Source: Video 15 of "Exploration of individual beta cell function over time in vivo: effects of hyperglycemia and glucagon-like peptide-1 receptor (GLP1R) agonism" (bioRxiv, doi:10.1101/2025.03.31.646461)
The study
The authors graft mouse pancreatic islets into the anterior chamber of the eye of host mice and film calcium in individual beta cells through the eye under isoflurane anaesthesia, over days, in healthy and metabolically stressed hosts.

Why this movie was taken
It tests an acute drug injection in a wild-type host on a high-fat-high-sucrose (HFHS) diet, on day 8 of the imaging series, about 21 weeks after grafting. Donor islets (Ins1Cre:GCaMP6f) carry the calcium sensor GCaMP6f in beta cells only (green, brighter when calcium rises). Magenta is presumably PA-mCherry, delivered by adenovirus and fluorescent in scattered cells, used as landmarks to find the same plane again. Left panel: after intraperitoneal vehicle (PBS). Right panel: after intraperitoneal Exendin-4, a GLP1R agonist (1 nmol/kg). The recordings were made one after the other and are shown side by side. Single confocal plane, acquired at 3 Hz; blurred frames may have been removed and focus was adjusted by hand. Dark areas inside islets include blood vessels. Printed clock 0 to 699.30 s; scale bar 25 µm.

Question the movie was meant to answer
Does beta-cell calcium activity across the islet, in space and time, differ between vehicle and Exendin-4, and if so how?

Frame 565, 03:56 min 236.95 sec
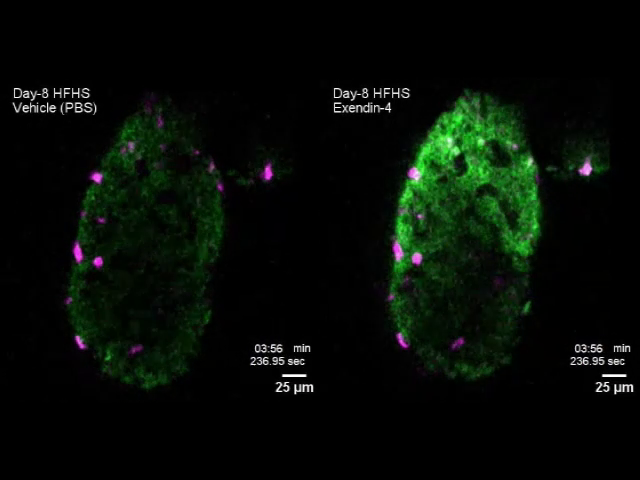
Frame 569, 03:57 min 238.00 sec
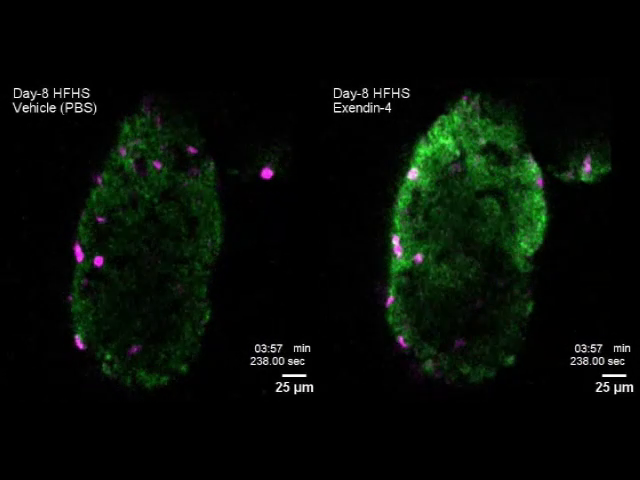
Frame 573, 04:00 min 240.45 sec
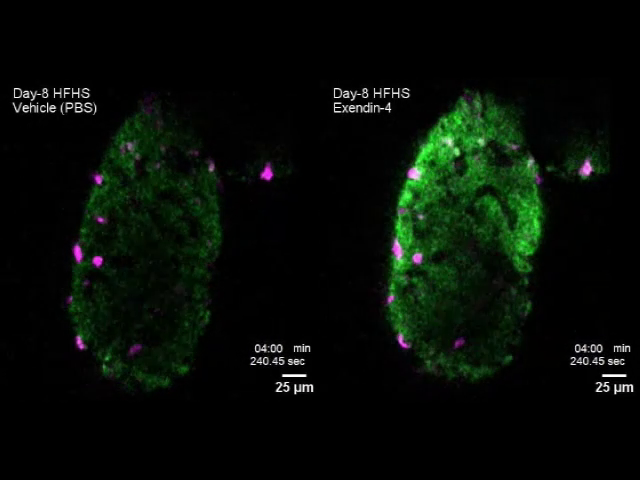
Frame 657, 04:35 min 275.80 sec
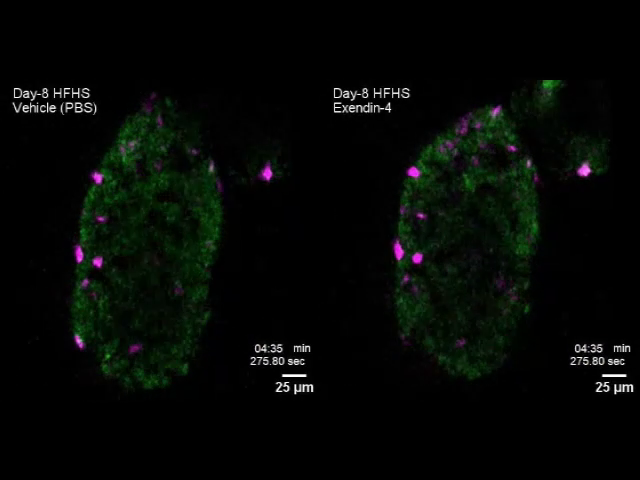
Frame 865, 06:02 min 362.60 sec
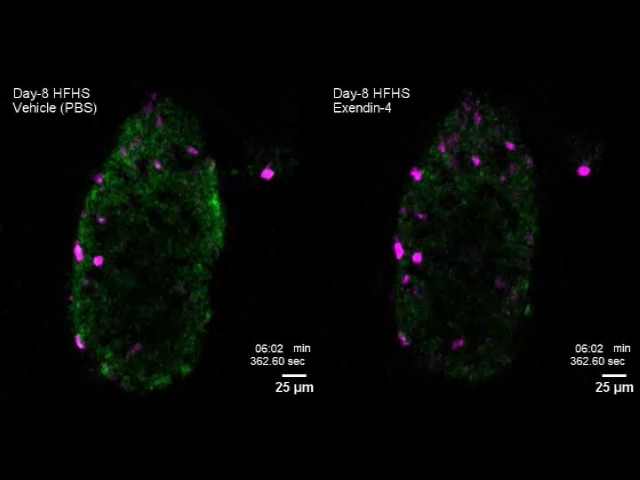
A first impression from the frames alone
One small spot on the lower flank stays bright in the quiet islet, inside the patch that later fires alone. Seen in frames: a small elongated bright GCaMP6f spot, about one cell in size, sits at the same place at 237-240, 276, 279, 300, 363, 379, 419 and 539 s, mostly while its surroundings are dim. It disappears when the plane shifts, as at 318 s. It lies in or next to the patch that fires alone at 332-344, 379-387 and 400-416 s. Inference: it may be a beta cell with chronically raised calcium that acts as a local trigger, an injured calcium-loaded cell, or merely a high expresser. The notes describe the patch but not this spot. Position alone does not show that it leads.

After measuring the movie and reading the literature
A steadily bright islet spot, not a trigger
One tiny spot at the edge of a grafted mouse islet stands out while its surroundings are quiet, but it mostly flickers because the tissue moves through the focal plane, it responds much less in proportion than its neighbours to three local calcium bursts, and nothing shows that it starts them.

The bright spot on the lower right edge of the Exendin-4 islet is real. In averaged quiet frames it is the strongest of 83 local green contrasts, about 9 by 5 um, with no mCherry-channel excess (close-ups). This is one spot in one islet.

It does not begin at frame 565. It is already ranked first in the first 70 s, and a spot within about 4 px of the same place ranks sixth of 87 in the separate vehicle recording. That these are the same cell is an inference. No counterpart was found in 3 of 3 earlier recordings of the islet, but the plane and mapping are too uncertain to call it absent.

Its flicker is mostly movement through the focal plane. The pattern of magenta landmarks predicts its brightness with r=0.86, but control regions also scored 0.52-0.77 when only 6 s were excluded. With 60 s excluded the spot keeps 0.71 while most responsive regions fall to 0.18 or less, the southern rim neighbour to 0.49. The Methods confirm manual refocusing and frame removal.

The decisive test asks how much it responds when neighbours fire. In plane-matched frames it rises in two of three bursts (68 to 95; 61 to 75) and not in the third (56 to 51). Regions in the patch rise 1.6-4.7 fold in the same frames. Its fractional gain is 0.12 (0.00-0.25), against 0.89, 1.63 and 1.42 for three regions measured the same way. So it responds weakly in proportion to its brightness; it is not shown to be silent. In burst 1 its absolute rise is near that of its neighbours, and its residual fluctuations are shared with nearby tissue (0.47-0.58) but not distant tissue (0.09). A small true response or light from neighbours could explain this. It is also dimmer early and late, on few frames, so constancy over the movie is not shown.

Nothing supports a trigger. No earlier rise is visible in 3 of 3 bursts at 1.3 s sampling. Lag correlations are all inside a shuffled null and decide nothing. A subsecond lead is untested.

Why it is bright is untested: sensor amount, sensor saturation, resting calcium, poor health or green autofluorescence are not separable with an intensity sensor, a caveat stated in PMC13124488. The source paper neither marks nor plots the spot; its leaders for this islet are on the upper right flank, and Supplementary Figs 2-3 are islet averages. It is a single example of a familiar kind of cell, of low interest.

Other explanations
1. Local trigger (about 4%): for, position beside the patch. Against, no rise in burst 3, which is strongest at the upper rim; no earlier rise visible in 3 of 3 bursts at 1.3 s sampling. The lag correlations are uninformative: all 11 lags lie inside the circular-shift null, so they neither support nor exclude leading or following.
2. Ordinary responding beta cell that merely contains more sensor (about 15%): would fit the absolute rise in burst 1; a pure high expresser should keep the same fractional response, and 0.12 vs 0.89-1.63 argues against it unless the sensor is saturated or the cell less coupled.
3. Chronically high calcium or injured cell: one possible cause within the best explanation (about 15%); no measurement separates it.
4. Green-only autofluorescent debris or host cell (about 10%): no mCherry-channel excess, rises in 2 of 3 bursts argue mildly against.
5. Compression or display artefact (about 1%): same place in tens of frames.

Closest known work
Nearest opened: PMC13124488 (passages read): methods paper advising exclusion of cells unresponsive to KCl and noting that GCaMP6 intensities are uncalibrated for calcium. Same: the kind of cell that needs caution. Differs: no in vivo rim cell, and no KCl test exists here. What is left as new is only one example, in one islet.
PMC11996457 (source preprint, opened by DOI): same movie, peripheral leaders; spot not described. PMC11820133 (passages read): peripheral beta cells lead waves, controlled by glucokinase; nothing on a bright weak responder in those passages.
Not opened, abstracts only: PMC5904127 (GCaMP perturbs L-type channels and accumulates in nuclei), PMC10527874 (islet autofluorescence reports damage), PMC11177084 (GCaMP6f islets in the eye).

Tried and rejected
Drug-induced spot: rejected, present before 70 s and matched under vehicle. Trigger: unsupported. My first reading that the spot follows its neighbours was dropped, because the lags are inside the null. My first reading that only burst 1 raised the spot was dropped: with more matched frames 2 of 3 do. The unscaled slope test was inadequate (spot 0.34 vs control 0.43) and was replaced by fractional gain with controls. Raw ROI trace: swings about 0-115 with plane. Two scripts failed and were rerun. Literature searches for such cells gave no direct match.

